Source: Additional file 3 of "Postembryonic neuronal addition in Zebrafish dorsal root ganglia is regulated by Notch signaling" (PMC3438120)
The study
The authors use transgenic zebrafish, live imaging, cell labelling and drug or heat-shock treatments to study where the sensory neurons of the dorsal root ganglia (DRG) come from and what controls their formation.

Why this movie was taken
It follows individual cells in the region of a forming DRG in a living, anaesthetised Tg(sox10:nlsEos)/Tg(neurod:TagRFP) embryo, with no drug treatment mentioned. Green is nuclear Eos, driven by the sox10 promoter in neural crest cells and cells derived from them; the protein is thought to be stable and to persist. Red is TagRFP driven by the neurod promoter, a reporter of neurons. Frames are confocal projections, one every 10 min for 26:30 h, from about 30 hpf; the printed clock counts from the start of imaging. After 26:30 a boxed area is shown again as a 4D close-up, then played in reverse with a tracked cell, so the clock does not only run forward. No scale is stated.

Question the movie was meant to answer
What do the labelled cells in the forming ganglion do over this period, and does their reporter expression change?

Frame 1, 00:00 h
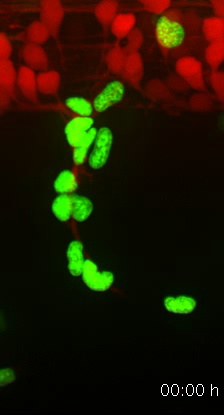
The embryo is assembling one segment's dorsal root ganglion (DRG), where neural crest cells give rise to sensory neurons and their glia. Crest cells migrate ventrally between the neural tube and the somite. In zebrafish, some settle beside the ventral spinal cord as the ganglion, while others follow motor axons and become Schwann cells. Sensory neurons normally arise through neurogenin1, upstream of neurod, so a crest-derived cell entering this fate should gain TagRFP. Because nuclear Eos is stable, it marks sox10 lineage rather than current sox10 activity and should remain visible in a new neuron. The movie can therefore ask which cells divide, move or become neurons.

At about 30 hpf, the spinal cord already holds many TagRFP-positive neurons, and their axons, probably motor, leave its ventral edge in a thin nerve. Eos-positive crest-derived cells have gathered at this exit point, where the DRG should form, and line the nerve ventrally, probably as Schwann cell precursors. The clustered cells show no clear TagRFP-filled cell body, so neuronal differentiation is not yet evident there; the red between them looks like axons. One Eos-positive nucleus overlaps TagRFP-positive neurons of the cord. It could be a crest cell passing over the cord or a central cell with sox10-driven expression, and a projection of one time point cannot tell these apart.

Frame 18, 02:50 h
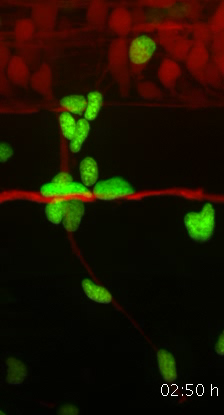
The ventral motor nerve is extending, with crest-derived cells following it and dividing. Its swollen, growth-cone-like tip advances to the ventral limit of view by about 01:20, ahead of Eos-positive nuclei that elongate and spread along the axons, as Schwann cell precursors do. One nucleus near the tip condenses by 00:30 and is two separating compact bodies at 00:40, so this precursor divides on the nerve.

A ganglion cell divides too: a large, smooth nucleus beside the cord at 00:30 and 00:40 gives way to two small, compact bars at 00:50, which round up as two nuclei by 01:00. Other elongated crest cells pass ventrally, while the two daughters and two neighbours settle as a compact group at the nerve exit. None fills with TagRFP, so neuronal fate remains undetected.

Between 02:20 and 02:50 a second axon bundle crosses the motor nerve. Its position and splayed leading fibres suggest the posterior lateral line nerve; the flattened Eos-positive cells on it are probably its co-migrating glia.

The Eos-positive nucleus overlying the cord moves and reshapes, so it is more likely a motile crest cell overlapping neurons in projection than a neuron carrying both reporters.

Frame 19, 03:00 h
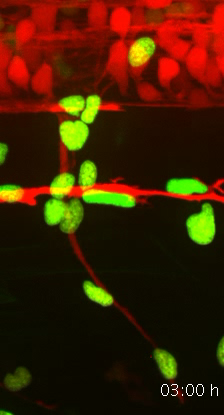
The putative lateral line nerve is recruiting glia along its length, which supports the earlier identification. In 10 minutes two flattened Eos-positive nuclei that had sat at the crossing with the motor nerve appear to have advanced in the direction of axon growth, and a third now lies on the nerve behind them. With one frame between, matching the nuclei is an inference. In zebrafish, these glia need the growing axons to guide them. Small TagRFP-positive side projections along the nerve are probably exploratory filopodia or later growth cones.

By contrast, the Schwann cell precursors on the motor nerve barely move. The ganglion cells stay beside the cord and pack closer, the lower two now overlapping in a heart-shaped outline.

No cell has visibly become a neuron: TagRFP brightens in the cord, nerves and nuclei all at once, so this is an imaging change, not neurod activation.

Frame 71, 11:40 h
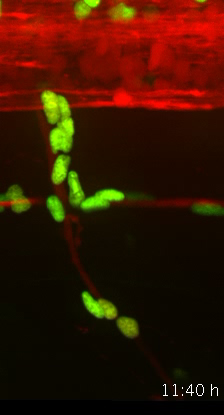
The forming ganglion adds progenitors by division rather than producing visible neurons. Its crest-derived cells gather into a tight column along the proximal motor nerve, and two divide in quick succession. One upper cell is in anaphase at 10:10. At the column's base another nucleus condenses at 10:00, forms a metaphase plate at 10:20 and splits at 10:30. Its ventral daughter lies separate below the column by 11:40, so this division supplies a cell that is now on the nerve. No ganglion cell body fills with TagRFP. The round TagRFP-positive cell at the cord's ventral edge lacks Eos, so it is probably a central neuron.

Nerve cells divide as well: one below the lateral line crossing at 06:40–06:50, one near the crossing at 08:00–08:10, and a distal Schwann cell precursor at 10:10–10:30, which expands the glial supply. Daughters of the 08:10 division then move along the path of the lateral line nerve, consistent with glia adopting it.

A weakly Eos-positive cell below the column distorts at 08:00 and is replaced by scattered small particles at 08:10, probably apoptosis. A neighbouring nucleus then sits there with bright inclusions, perhaps having engulfed some. In zebrafish, crest cells can clear dying cells early in development (PMC10562931).

The lateral line nerve's temporary disappearance probably reflects its depth relative to the imaged stack, not axon loss.

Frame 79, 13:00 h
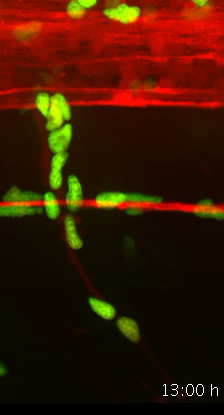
A probable first neuron is emerging in the ganglion while the Schwann cell lineage on the motor nerve is redistributing. A slender upper nucleus stands out by its higher red-channel signal by 12:00, then slides ventrally between the two daughters of the 10:10 division. By 12:40 to 13:00 it has cleared most of the cord's edge and keeps the tint, while its neighbours under the same exposure stay Eos-dominated. Early neurod activity is therefore plausible, although cord axons overlap part of it and no separate cell body is outlined.

Migration on the nerve is not strictly outward. One distal precursor, with dimmer nuclear Eos, slips past its brighter neighbour between 11:50 and 12:10, then travels back toward the cord and by 12:50 lies just below the lateral line crossing. Its two companions stay almost in place, so this is one cell's own movement rather than tissue drift. The axons probably serve as a two-way track, and moving apart after division would help glia cover bare nerve, though this single case cannot show what drives it.

At the crossing, two overlapping glial nuclei move away from the motor nerve along the lateral line nerve. That nerve repeatedly fades and returns, supporting a focal-depth effect.

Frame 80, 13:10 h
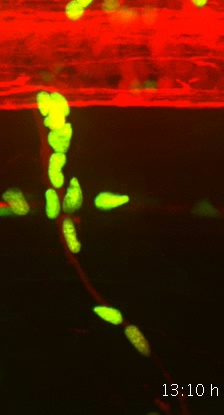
The Schwann cell precursors at the far end of the motor nerve are spreading outward. Both distal nuclei shift ventrally along the axons in these 10 minutes, the dimmer leading one farther, and it becomes longer and narrower, as expected of a cell stretching along a thin axon track. The ganglion column stays put, so this is not whole-tissue drift. The precursor that had travelled back has stopped just below the crossing, leaving the nerve between it and the distal pair uncovered by nuclei.

The lateral line nerve and most of its flattened glia fade together while the ganglion stays sharp, so these superficial structures have probably left the imaged depth. One tapered nucleus beside the crossing stays bright, so this member of the overlapping pair, which I earlier placed on the lateral line nerve, may lie deeper and only overlap that nerve in projection.

The upper ganglion nuclei look more TagRFP-tinged, but the cord, background and other nuclei brighten in the same frame, so this jump is an imaging change, not new neurod activity. It also saturates the candidate neuron's signal, so only its tint before the jump, already above that of neighbouring nuclei, counts as possible neurod expression.

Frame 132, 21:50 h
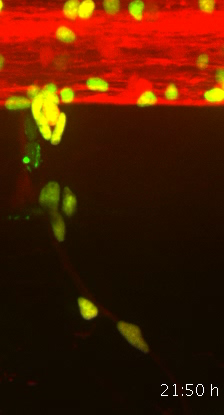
The ganglion separates from its nerve glia while one cell keeps a neuronal signal. At 14:30 a basal progenitor shows an oblique chromatin bar and at 14:40 it is two compact nuclei, so it divides. By 16:00 the upper cells have condensed beside the cord, while an elongated cell below them has joined the Schwann cell precursors at the crossing, leaving bare nerve between. The candidate neuron stays nearly saturated; a TagRFP-rich rim shows from about 15:10 and a core among slender Eos-positive nuclei, perhaps satellite glia, from about 20:20. Much of the extra strength by 21:50 is an imaging change, because at 21:20 cord and nerve glia brighten too.

A rounded precursor at the crossing breaks up at 16:00–16:20, probably by apoptosis. One compact body appears on the neighbouring cell at 16:30, rises to the ganglion by 17:00, then travels at the end of a faintly Eos-positive nucleus that had appeared over the motor root. This nucleus rounds up at 20:50 and is two by 21:10, with fragments beside one, so a dividing cell is probably clearing the debris. It could be motor exit point glia, sox10-positive cells that leave the cord near 50 hpf and divide (PMC7886336).

Beside the crossing, the overlapping pair of glial nuclei simply separates at 14:30–14:50. Eos-positive cells accumulate in the ventral cord, probably of the oligodendrocyte lineage.

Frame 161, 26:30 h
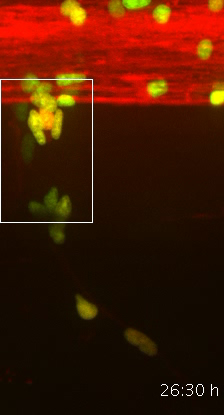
The ganglion now appears to contain its first sensory neuron, about 56 hpf. The central cell's TagRFP rises relative to Eos by about a quarter over this interval, more than in distal nerve glia, and by 25:00 it stands out from equally exposed neighbours. TagRFP also extends below its nucleus, probably into cytoplasm or an early process, which photoconverted nuclear Eos would not explain. Eos persists there, so a crest-derived cell has probably activated neurod, though projection overlap and some fading of Eos leave doubt about how much the reporter itself rises. The slender flanking nuclei hug it without gaining this signal, as expected of satellite glia, which in zebrafish enclose the neuron's soma soon after it differentiates (PMC6098834).

At the crossing, a large glial nucleus condenses from about 23:30 and is in anaphase at 23:50, with two separated chromatin masses. The daughters are two smaller nuclei by 24:10, so nerve glia still proliferate while the neuron differentiates.

In the cord, presumed oligodendrocyte-lineage cells remain motile, one moving dorsally between 24:20 and 25:00. Debris granules stay with the lower of the two faint nuclei beside the motor root and are almost gone by 24:30, while both nuclei stay intact. This fits a cell that has taken up and degraded remains of another, not one that is dying.

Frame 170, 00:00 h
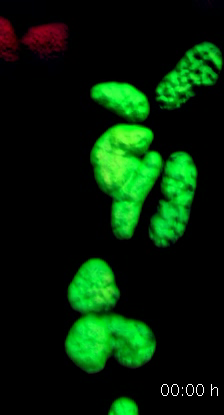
The ganglion has not reverted: the clock has restarted, so this appears to be the boxed region at the start of imaging, re-rendered in 3D. If so, the crest-derived cells are still uncommitted as far as neurod shows, hours before one probably became a neuron. Several nuclei press together beside the cord, with elongated ones alongside and a trio more ventrally, perhaps future ganglion cells or Schwann cell precursors not yet separated along the nerve.

None has the strong TagRFP core seen at 26:30. The only distinctly TagRFP-positive bodies lie dorsally, away from the cluster and without visible Eos, and are probably cord neurons. This fits the earlier reading that the red between the clustered cells was axonal, and that neurod switches on later within a cell already carrying stable Eos.

Display thresholding could hide weak TagRFP and thin axons, and probably causes the pitted nuclei, which need not be dying. Touching nuclei still prevent identifying the neuron's precursor here.

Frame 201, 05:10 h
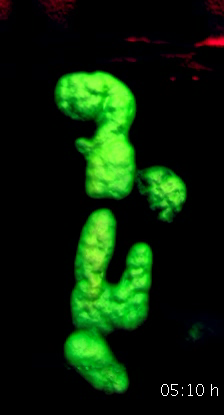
The crest-derived population is sorting into a ganglion group beside the cord and Schwann cell precursors along the nerve, and a ganglion progenitor divides as this starts. Its large, smooth nucleus is compact at 00:40 and replaced at 00:50 by two small, dense nuclei, one dumbbell-shaped. By 01:40 these are larger and coarser, as daughters re-expand after mitosis. Meanwhile an elongated nucleus leaves the cluster ventrally.

Four upper nuclei are distinct at 02:30 and then press together. The group is not sealed: one elongated nucleus stretches from its base from 04:40 and by 05:10 lies free below, beside the nerve's precursors, while the others stay compact by the cord. A pitted, weakly Eos-positive cell that came down from over the cord brushes the top of the group from 04:20 and drops from view by 05:10.

The ventral trio's region remains associated with the nerve, favouring Schwann cell fate there. By 02:50 the lateral line nerve and flattened nuclei cross it, and another flattened nucleus lies stretched there at 04:20 to 04:50, fitting glia travelling along that nerve.

Ganglion nuclei gain only a slight red tinge from 03:00, when nerve glia gain it too in a single frame, and none develops the strong TagRFP core seen later, so these progenitors still show no neurod activation.

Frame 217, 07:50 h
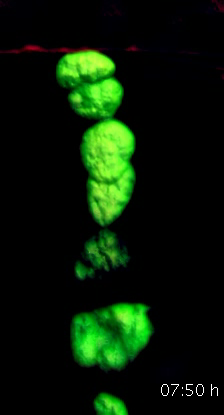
The forming ganglion is still exchanging cells with the nerve below. Between 06:00 and 06:30 an elongated nucleus that had been pressed against the ventral group shifts dorsally, joins the base of the column and shortens there by 07:00, while the ventral nuclei stay behind or sink, exposing a gap along the nerve. It is probably the same cell that slipped out of the column around 05:00, so this looks like a return rather than a new recruit. Ganglion membership is therefore not yet fixed, and position alone at 05:10 did not show Schwann cell fate.

The nerve gains cells by division: the lowest ventral nucleus rounds up with a rough outline by 06:40, and at 06:50 it is two small parallel bars set apart along the nerve. These are the daughters of a Schwann cell precursor in anaphase.

The upper ganglion cells had not firmly adhered: their nuclei come apart by 06:00, then restack into a narrow column of about four by 07:50. A weakly Eos-positive cell beside it slips underneath, perhaps onto the nerve; its pitting is probably thresholding. A flattened nucleus seen beside the ventral group at 07:00 is probably lateral line glia passing through.

No ganglion cell shows a TagRFP core, so this reshuffling precedes detectable neurod activation.

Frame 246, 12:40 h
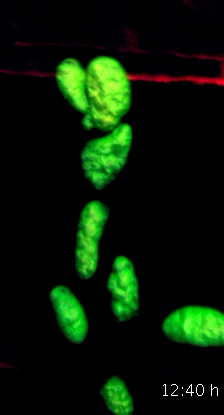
The ganglion gains cells through two divisions and yields one daughter to the nerve. At 10:10 the second nucleus of the column is two small parallel bars in anaphase. A basal cell then shows a metaphase plate at 10:20 and separates along the nerve's axis at 10:30. Its ventral daughter stretches with the base at 11:00 and by 11:40 lies free on the nerve, so one progenitor has probably placed cells in both compartments.

Above, the topmost cell does not divide. From 12:00 it slides ventrally between the two 10:10 daughters and reaches the base of the upper cluster by 12:40, slightly more red-channel-rich than they are. This could be early neurod activity.

The weakly Eos-positive cell that had slipped under the column seems to die: it is ragged at 08:00, and small particles scatter from its place at 08:10–08:20. A ventral nucleus moves up into that place by 08:30 with bright inclusions, perhaps engulfed debris, so the nucleus seen there afterward is probably a different cell.

Near the crossing another precursor divides at about 08:10. One daughter advances along the lateral line path from 08:40. A second cell, probably its sister, turns wedge-shaped toward it at 11:00 and meets it by 11:10–11:50. Motor-nerve precursors may therefore supply lateral line glia, though projection does not prove that they contact that nerve.

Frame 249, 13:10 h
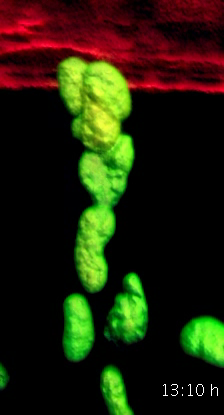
The crest-derived cells are rearranging along the nerve, and the link between ganglion and nerve is re-forming. The elongated cell that had come free below the column extends its dorsal end from 12:50 and meets the column's tapering base by 13:00, so its detachment was not final.

More ventrally, a nucleus rises along the nerve by 12:50 and narrows, probably the precursor seen returning toward the cord in the whole view. It stops advancing and sinks slightly by 13:10, partly with the whole scene. The lateral line nucleus keeps moving away from the nerve, while the nucleus nearest it resolves into two overlapping cells, one slender.

At 13:10 TagRFP jumps across the cord and all nuclei redden and look larger within one frame, so this is an imaging change, not neurod activation. A rounded body at the base of the upper cluster is redder than its neighbours, and was slightly so at 12:40. It could be the future neuron, but overlap leaves this unproven.

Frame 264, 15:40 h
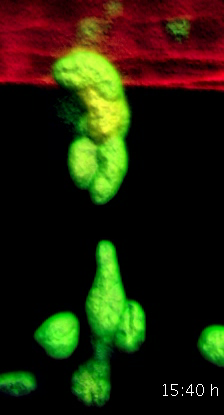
The ganglion is becoming separate from its nerve glia, and one of its cells is probably beginning neuronal differentiation. The redder body below the uppermost nuclei stays at the cord's edge and remains redder than equally exposed ganglion and glial nuclei through 15:40. A single exposure change cannot explain a difference between cells, so neurod may already be active, although overlap still hides whether Eos and TagRFP share a cell.

Below it a progenitor divides. The base draws together and compacts by 14:00, becomes an oblique body with a dense bar by 14:30, and is two small, separated nuclei at 14:40. By 15:40 these are larger and lie side by side beneath the presumed neuron, as daughters re-expand after mitosis. The other nucleus that had been in the base seems to move up along the presumed neuron's flank.

The elongated cell's contact with the column was brief: it has detached by 14:00, descends mostly after 14:50 and settles at the crossing, a likely Schwann cell precursor. Faint Eos-positive cells also emerge in the ventral cord, perhaps oligodendrocyte-lineage cells. A still fainter one appears just below the cord's edge beside the ganglion by about 14:50, near the motor root, and could be a glial cell leaving the cord or a deeper crest cell.

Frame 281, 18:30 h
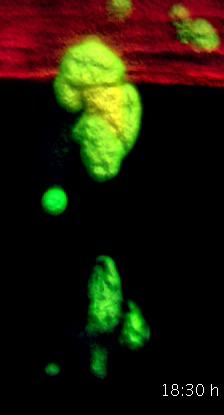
The ganglion's candidate neuron keeps its TagRFP while neighbouring cells wrap it, and a crest-derived precursor on the nerve probably dies. The neuron's signal stays well above the ganglion's other nuclei from 15:40 through 18:30, favouring neurod activation over exposure. The nucleus beside it stretches dorsally along its flank by 17:30, and by 18:30 a nucleus caps it from below, fitting future satellite glia.

At the crossing, the rounded precursor on the head-ward side of the motor nerve loses its smooth outline at 16:00 and breaks into compact bodies by 16:20–16:40. They never re-expand into nuclei, and those left ventrally dwindle to a speck, so apoptosis fits better than mitosis. One smooth sphere, probably a fragment of this cell, lies over the elongated neighbour at 16:30, has moved up the nerve by 16:50 and reaches the ganglion's edge by 17:00. By 17:10 its red-channel signal is gone while Eos remains, as it is in the ventral fragments. It then turns back ventrally.

Passive drift would not carry one fragment up and down while its neighbours stay. A phagocyte probably carries it: from about 17:30 the sphere keeps to the end of a faintly Eos-positive nucleus beside the ganglion, which may have taken it up.

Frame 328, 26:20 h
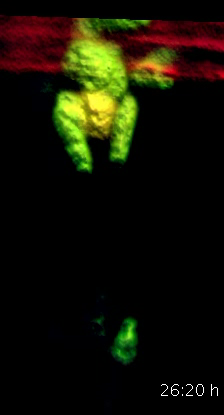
The ganglion is settling into a neuron with probable satellite glia around it, while debris beside it is cleared. The central cell keeps TagRFP well above its Eos-dominated neighbours and stays Eos-positive, so a crest-derived cell that has turned on neurod looks secure. The rise at 21:20 is partly an imaging change, since all nuclei and the cord gain red signal in that frame; the contrast with its neighbours stays similar across it. The nucleus capping it from below shifts to one flank by 20:10, and by 20:40 elongated nuclei on either side meet beneath the neuron. They part ventrally by 22:10, probably leaving room for a process, though no axon is resolved.

The detached Eos-positive sphere stays at the end of a faint nucleus through 20:30. This nucleus rounds up by 20:50 and two fainter nuclei stand in its place at 21:10, which fits division; thresholding makes both look ragged. The sphere then shrinks, sheds pieces, breaks into specks by 22:10–22:40 and is nearly gone by 23:40. The faint nuclei persist, so a phagocytic cell digesting an apoptotic body fits best.

At the crossing, the broad glial nucleus condenses into two lobes by 23:40 and is replaced by two smaller nuclei by 25:00, supporting the division already noted. Their near absence at 26:20 is probably thresholding or depth.

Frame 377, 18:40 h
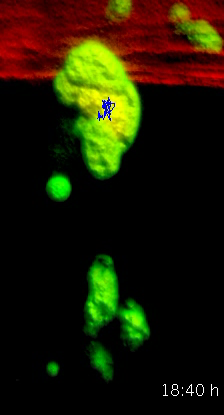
With playback reversed, the presumed sensory neuron can be traced back from its differentiated state, and from 26:20 to 18:40 it remains one cell that neither divides nor leaves the ganglion. The authors' track stays knotted within about one nuclear width, so the neuron is nearly stationary while its neighbours rearrange. Read in true time, it already carries far more TagRFP than its neighbours at 18:40 and keeps that lead to the end, while Eos persists. Its apparent strengthening at 21:20 is shared by other nuclei and the cord, so it is largely an imaging change rather than a second surge of neurod. This fits a reporter held high in a postmitotic crest-derived cell. Faint TagRFP below the nucleus at 22:40 and 24:10 probably marks cytoplasm or an early process.

The nucleus that caps it from below at 18:40 lies beside the opposite flanking nucleus at 20:00 and by 21:20 seems to have lengthened along the neuron's side. Both flanking cells, probably satellite glia, thus narrow around the neuron. The sphere rides beside a faint nucleus, breaks into fragments by 22:40 and is nearly gone by 24:10, again favouring apoptotic clearance by another cell.

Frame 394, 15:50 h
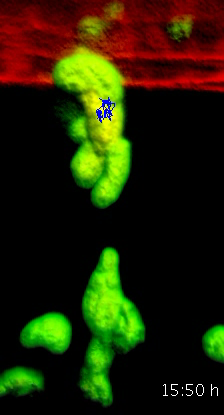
The presumed sensory neuron is already expressing TagRFP above its neighbours at 15:50, and the authors' track keeps it as one nearly stationary cell back to this time. Read in true time, it changes from a slender body tapering ventrally between two basal nuclei at 15:50 to a broader one by 18:10. Its ventral end looks relatively TagRFP-rich through 17:20, probably cytoplasm or an early process where nuclear Eos is sparse. From 17:20 the elongated basal nucleus draws up beneath it, compacting the ganglion around it, as future satellite glia might. The other, rounded basal nucleus becomes smaller in outline by 16:50 and is hard to separate afterwards, more likely tucked behind its neighbours than lost.

The compact sphere comes from the nerve, not from the ganglion. The rounded precursor on the head-ward side of the crossing crumples at 16:00–16:20 and breaks into compact bodies. One lies over the elongated cell at 16:30, below the ganglion at 16:50 and beside the neuron by 17:00–17:20, then descends. A phagocyte carrying an apoptotic body could explain this path; the faintly Eos-positive nucleus next to the sphere from 17:20 is a candidate.

The remaining fragments ventral to the crossing dwindle to a small sphere by 18:40, again favouring death over division.

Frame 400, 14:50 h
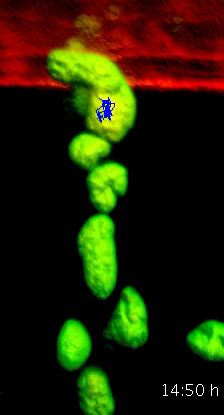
The ganglion is separating from its nerve glia by movement on both sides (read in true time, 14:50 to 15:50). The two small basal nuclei, which appeared at 14:40 by division, start stacked below the presumed neuron, press together, then draw up beneath it and lie side by side by 15:40. The cleft lower one becomes smooth and elongated, as a daughter re-expands after mitosis. Below them, the likely Schwann cell precursor slides ventrally, opening a gap by 15:10. Its nucleus elongates, then widens at the crossing with a narrow dorsal tail, as in a cell squeezing along the nerve.

The presumed neuron already carries more TagRFP than its neighbours at 14:50, so neurod activation probably began earlier. It stays at the cord's edge but narrows ventrally as the basal cells press in.

Beside the crossing, a dim, ragged band lies under the wedge-shaped precursor from 15:10 to 15:30. It is probably the dimmer precursor just ventral, stretching dorsally along the nerve and roughened by thresholding, since by 15:50 the two are continuous while the wedge-shaped nucleus keeps its outline. On the head-ward side of the nerve, another precursor rounds up and shifts away from the crossing, becoming bean-shaped by 15:50.

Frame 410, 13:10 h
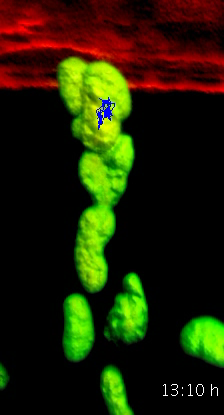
The presumed sensory neuron already stands out by its TagRFP at 13:10, and the authors' track confirms it as the redder body I suspected at the base of the upper cluster. Read in true time (13:10 to 14:50), it shifts dorsally by less than a nuclear width and stays redder than ganglion and nerve nuclei in the same frames, favouring early neurod activity over exposure. Beside it, an upper nucleus bends into an arch over its dorsal side, as a future satellite cell might.

A basal progenitor divides beneath it. The base compacts by 14:00, becomes an oblique body with a dense bar by 14:30, and is two small, separated nuclei at 14:40. Two nuclei were present in the base at 13:10; the second probably moves up along the neuron's flank, leaving the other to divide. The presumed neuron itself does not, so proliferation and neuronal differentiation occur in neighbouring cells at the same time. The elongated cell loses contact between 13:40 and 14:00, as the base draws together.

A ventral precursor rises to meet the wedge-shaped one by 14:10, then withdraws by 14:30, so these two cells readily overlap in projection at the crossing.

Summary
Neural crest cells follow the motor nerve and sort into a sensory ganglion beside the spinal cord and Schwann cell precursors along the nerve. Stable nuclear Eos marks this lineage, while TagRFP reports neurod activation. Ganglion progenitors divide at 00:50, 10:10, 10:30 and 14:30–14:40. Nerve cells divide too: distally at 00:40 and 10:10–10:30, ventrally at 06:50, and near the crossing at about 08:10 and 23:50. The lateral line nerve arrives between 02:20 and 02:50 with flattened glia. Until 14:00 the column also exchanges cells with the nerve; afterwards the two separate. From about 12:00 one slender, undividing cell carries more red-channel signal than its neighbours. It slides between the two 10:10 daughters to the base of the upper cluster by 12:40, then stays nearly stationary, keeping its lead to 26:30, while Eos-dominated cells, probably satellite glia, narrow around it. Single-frame jumps at 03:00, 13:10 and 21:20 are imaging changes. Two crest-derived cells probably die on the nerve, at 08:00 and 16:00–16:20. A fragment of the second travels up to the ganglion, then stays with a faintly Eos-positive cell that itself seems to divide by 21:10, and is nearly gone by 24:00.

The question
The movie answers this, convincingly for one cell. Crest-derived cells in the ganglion move, rearrange and divide, and one then gains TagRFP while keeping Eos. In the reversed replay the authors' track runs from this neuron all the way back to 00:00. It passes through the upper cell that does not divide at 10:10, and enters one daughter of the 00:50 division. If that track is right, the neuron was born then and became distinguishable by TagRFP some 11 hours later, without dividing again; its flanking neighbours stay Eos-dominated. The link is firm back to about 13:10. The slide from the top of the column at 11:50–12:40 is also visible as a tinted cell, but overlapping nuclei at 04:10–06:00 leave the earlier identity resting on the authors' track. Overlapping cord axons, saturation and possible Eos photoconversion blur the exact onset. Whether the neighbours remain progenitors is not shown.

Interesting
1. One progenitor may feed both ganglion and nerve. After the 10:30 division the ventral daughter leaves the column, touches it again at 13:00 and settles at the crossing. Earlier an elongated cell slipped out near 05:00 and probably returned by 06:30. Fate may therefore follow final position rather than birth. I am confident of the division and exit, less so of the return. Sparse photoconversion with membrane labelling could test this.

2. Dying crest cells seem to be cleared by their neighbours. Particles scatter at 08:10 and a nearby nucleus then shows bright inclusions; after 17:10 a compact body rides on a faint nucleus beside the motor root. Crest cells are reported to engulf debris until about 36 hpf (PMC10562931), slightly before these events. The faint cell could be motor exit point glia, which leave the cord near 50 hpf and divide (PMC7886336). I am fairly sure of the deaths, but phototoxicity is possible and engulfment is inferred. Caspase and phagosome reporters, an nkx2.2a marker and less-illuminated controls would help.

3. Motor-nerve precursors may supply lateral line glia: daughters of the 08:10 division move along that path, and a distal daughter travels back toward the cord at 11:50–12:50. I am confident of the movements, less so of contact with the lateral line nerve. Single-cell photoconversion and ablation of that nerve could test it.

